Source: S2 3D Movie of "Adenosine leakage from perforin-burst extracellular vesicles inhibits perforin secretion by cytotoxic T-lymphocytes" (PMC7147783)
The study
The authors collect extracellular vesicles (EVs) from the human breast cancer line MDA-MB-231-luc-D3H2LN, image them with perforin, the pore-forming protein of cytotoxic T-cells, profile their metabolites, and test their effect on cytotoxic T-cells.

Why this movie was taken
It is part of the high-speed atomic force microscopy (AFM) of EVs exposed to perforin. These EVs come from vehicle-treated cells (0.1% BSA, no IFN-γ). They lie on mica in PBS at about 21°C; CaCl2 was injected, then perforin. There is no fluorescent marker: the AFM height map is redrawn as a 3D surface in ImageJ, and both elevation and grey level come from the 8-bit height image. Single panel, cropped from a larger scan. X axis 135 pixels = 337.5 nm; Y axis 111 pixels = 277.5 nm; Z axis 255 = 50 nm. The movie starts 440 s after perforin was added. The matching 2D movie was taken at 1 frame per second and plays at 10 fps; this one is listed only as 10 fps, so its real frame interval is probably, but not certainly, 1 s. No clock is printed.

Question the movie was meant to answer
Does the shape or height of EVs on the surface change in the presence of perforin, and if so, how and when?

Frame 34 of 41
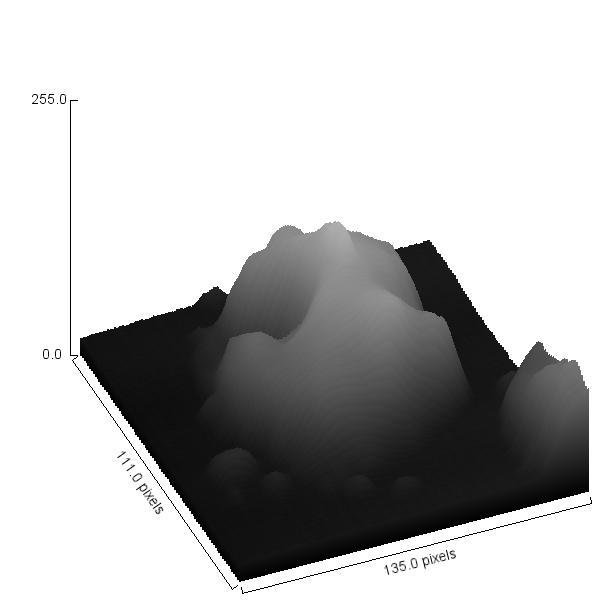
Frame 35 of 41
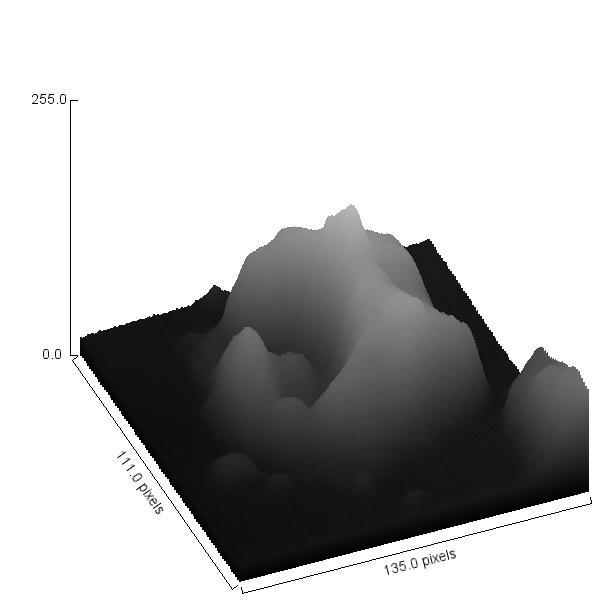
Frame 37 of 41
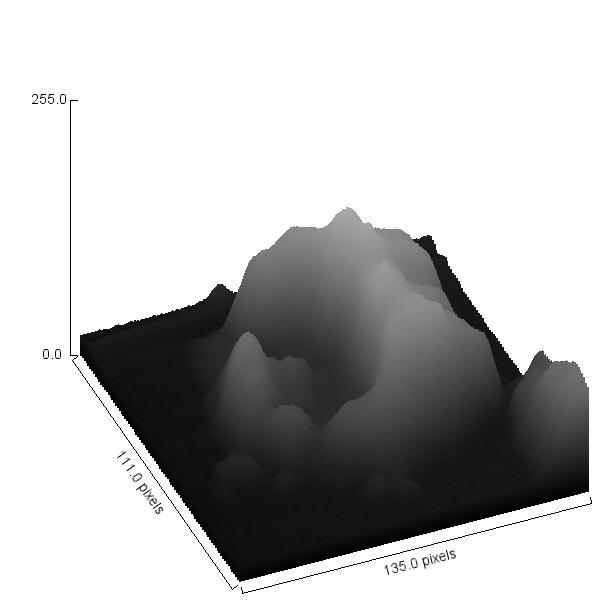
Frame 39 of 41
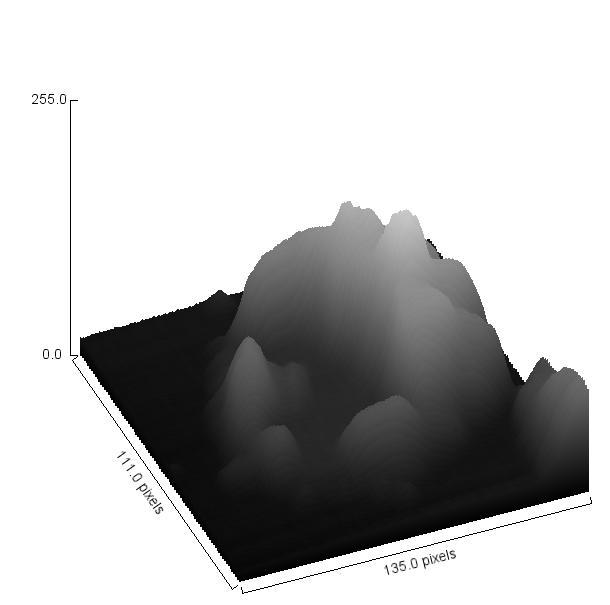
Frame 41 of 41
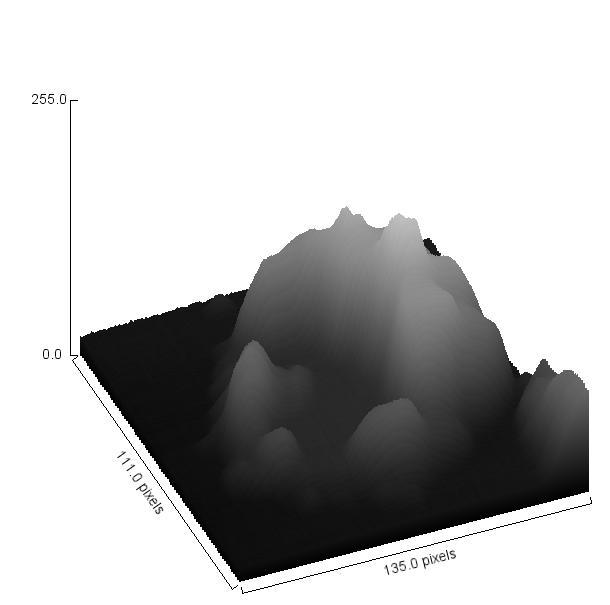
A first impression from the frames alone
The vesicle loses a flank down to near the mica, but the rest rises instead of deflating. Frames show the flank away from the neighbour dropping almost to the mica while the surviving body grows taller and spreads toward the neighbour. The notes' measurements give no fall in summed height (about +10%) and a footprint about 40% larger. A fluid-filled sac with a hole tens of nanometres wide should slump everywhere. Inference: the lumen may be a gel-like or protein-dense core, or several small compartments, that holds its shape and is pushed or recoils aside. If so, a perforin-opened EV may not simply spill its cargo. Tip broadening of steep new edges could account for some or all of the apparent gain.

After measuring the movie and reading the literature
Burst vesicle's surviving half slides aside without deflating
In the one vesicle of this movie, one side opened down to a membrane-thin patch while the rest slid about 30 nm sideways as a standing body; most of its apparent growth comes from the sliding and the spread patch, and vesicles in the other movies mostly lost volume.

The reader saw a vesicle lose one flank almost to the mica while the rest grew and spread. In 1 of 6 collapsing vesicles that I measured, the one in this movie, summed height indeed does not fall; in 4 of 6 it clearly falls, and one is cropped. The tests that would settle the interior, a calibrated tip, retrace scans and a lumen label, cannot be run on these files.

I measured the 2D S2 movie of the same event, which shows the entire neighbour. A 35 nm opening appears at frame 34, is 66 nm wide a frame later and about 106 nm by frame 41. The floor is a flat plateau about 5 nm high, as expected of one lipid bilayer. So a roof opens on one side and a membrane-like patch stays and spreads.

Most of the growth is ordinary. Summed height rises 14% and footprint 44% while the neighbour changes by less than 2%; the added thin floor equals the whole gain. The tall part loses 4%, later 13%. Erosion with assumed 20-25 nm tips removes nearly all the gain. The body slides about 30 nm with its relief kept; followed as it moves, its mean height is up 15-22% at first and within 6% of the original later.

What remains is the standing body. A fluid sac with so wide a hole should drain before the next scan (established physics), and a crude membrane budget leaves too little bilayer to fill the body. A core, lobe, resealed compartment or water-filled folds would fit; none was tested. Probe sweeping may help to displace it: residues move to image right in 4 of 6 vesicles, but one moves left and one hardly moves.

The other movies limit the claim. S3 loses about 90% and a small S5 vesicle about 70%. The large S4/S5 vesicle keeps a residue rising from 57 to about 84 nm while its volume falls by more than half; S2 Fig plots that spike. In calcium alone, 0 of 3 vesicles opened in the frames measured, but the tallest dropped from 56 to 40 nm and apparent volumes were unstable. Perforin as the cause is the paper's inference.

The paper shows the crescent in Fig 1A and calls it bursting, without analysing the residue. One-sided liposome rupture and lobed, partly open, multi-compartment EVs (the nearest paper) are known. New is the time course and volume account of one opening vesicle, and the spread of outcomes.

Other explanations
1) Tip broadening makes the gain: 0.7 for the gain, 0.1 for the standing body.
2) Gel-like, dense or multi-compartment lumen (the reader's inference): 0.3, compatible with the best explanation. For: lobed before opening, slides as one piece, membrane budget, no slump beside a 66 nm hole; S4's EV had a tall core before opening. Against: no lumen contrast; 4 of 6 EVs clearly lose volume.
3) Only folded top membrane plus trapped buffer: 0.35. For: thin rim in S3. Against: rough membrane budget.
4) Probe sweeps loosened material along the fast axis: 0.4 as contributor. For: residue centroid moves to image right in 4 of 6 EVs (S2 large 31, S2 second 23 cropped, S3 19-38, S4 large 13-68 nm). Against: S5 small moves left 19-47 nm, S5 top-left 2 nm; intact neighbour not pushed; no strong edge lag. S3 box may include debris.
5) Drift, gain or display: <0.05; neighbour constant within 2%.
6) Opening by the tip or calcium without perforin: not excluded. Against: 0 of 3 S1 EVs opened in measured frames.

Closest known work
Nearest: PMC9220600 (opened): CSF EVs by liquid AFM on mica and cryo-TEM; multilobed (17% of 408), cup-shaped and partially open EVs, vesicles within EVs, electron-dense inner vesicles. Same: partly open and multi-compartment EVs exist. Differs: static, no perforin, no before/after.
PMC2680641 (opened): liposomes on SiO2 rupture by opening on one side and unfolding; bilayer edges can be pinned; tip manipulation of vesicles cited. Same: one-sided opening to a patch. Differs: no standing residue.
PMC7147783 (source, opened): shows the events, does not measure them.
PMC6957514 (abstract only): HS-AFM of annexin-V on membranes.
Left as new: the time course and volume account of one opening EV, and the spread of outcomes between EVs. Searches 29, 30, 35-38 found no such account.

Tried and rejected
Drift/gain: neighbour constant. Floor is mica: rejected, ~5 nm plateau. Strong inflation: rejected, late registered ratio 1.01-1.06. Volume retention general: rejected, 1 of 6. Feedback-lag asymmetry: slopes 0.65/-0.51 (neighbour), 0.79/-0.81 (body), no strong lag. Probe sweep: 4 of 6 move to image right, 1 left, 1 still; undecided. S1 control: no opening in 12 frames, but tops fall and apparent volume is unstable. S2 second EV as volume replicate: cropped. Tip erosion is a range, not a correction.

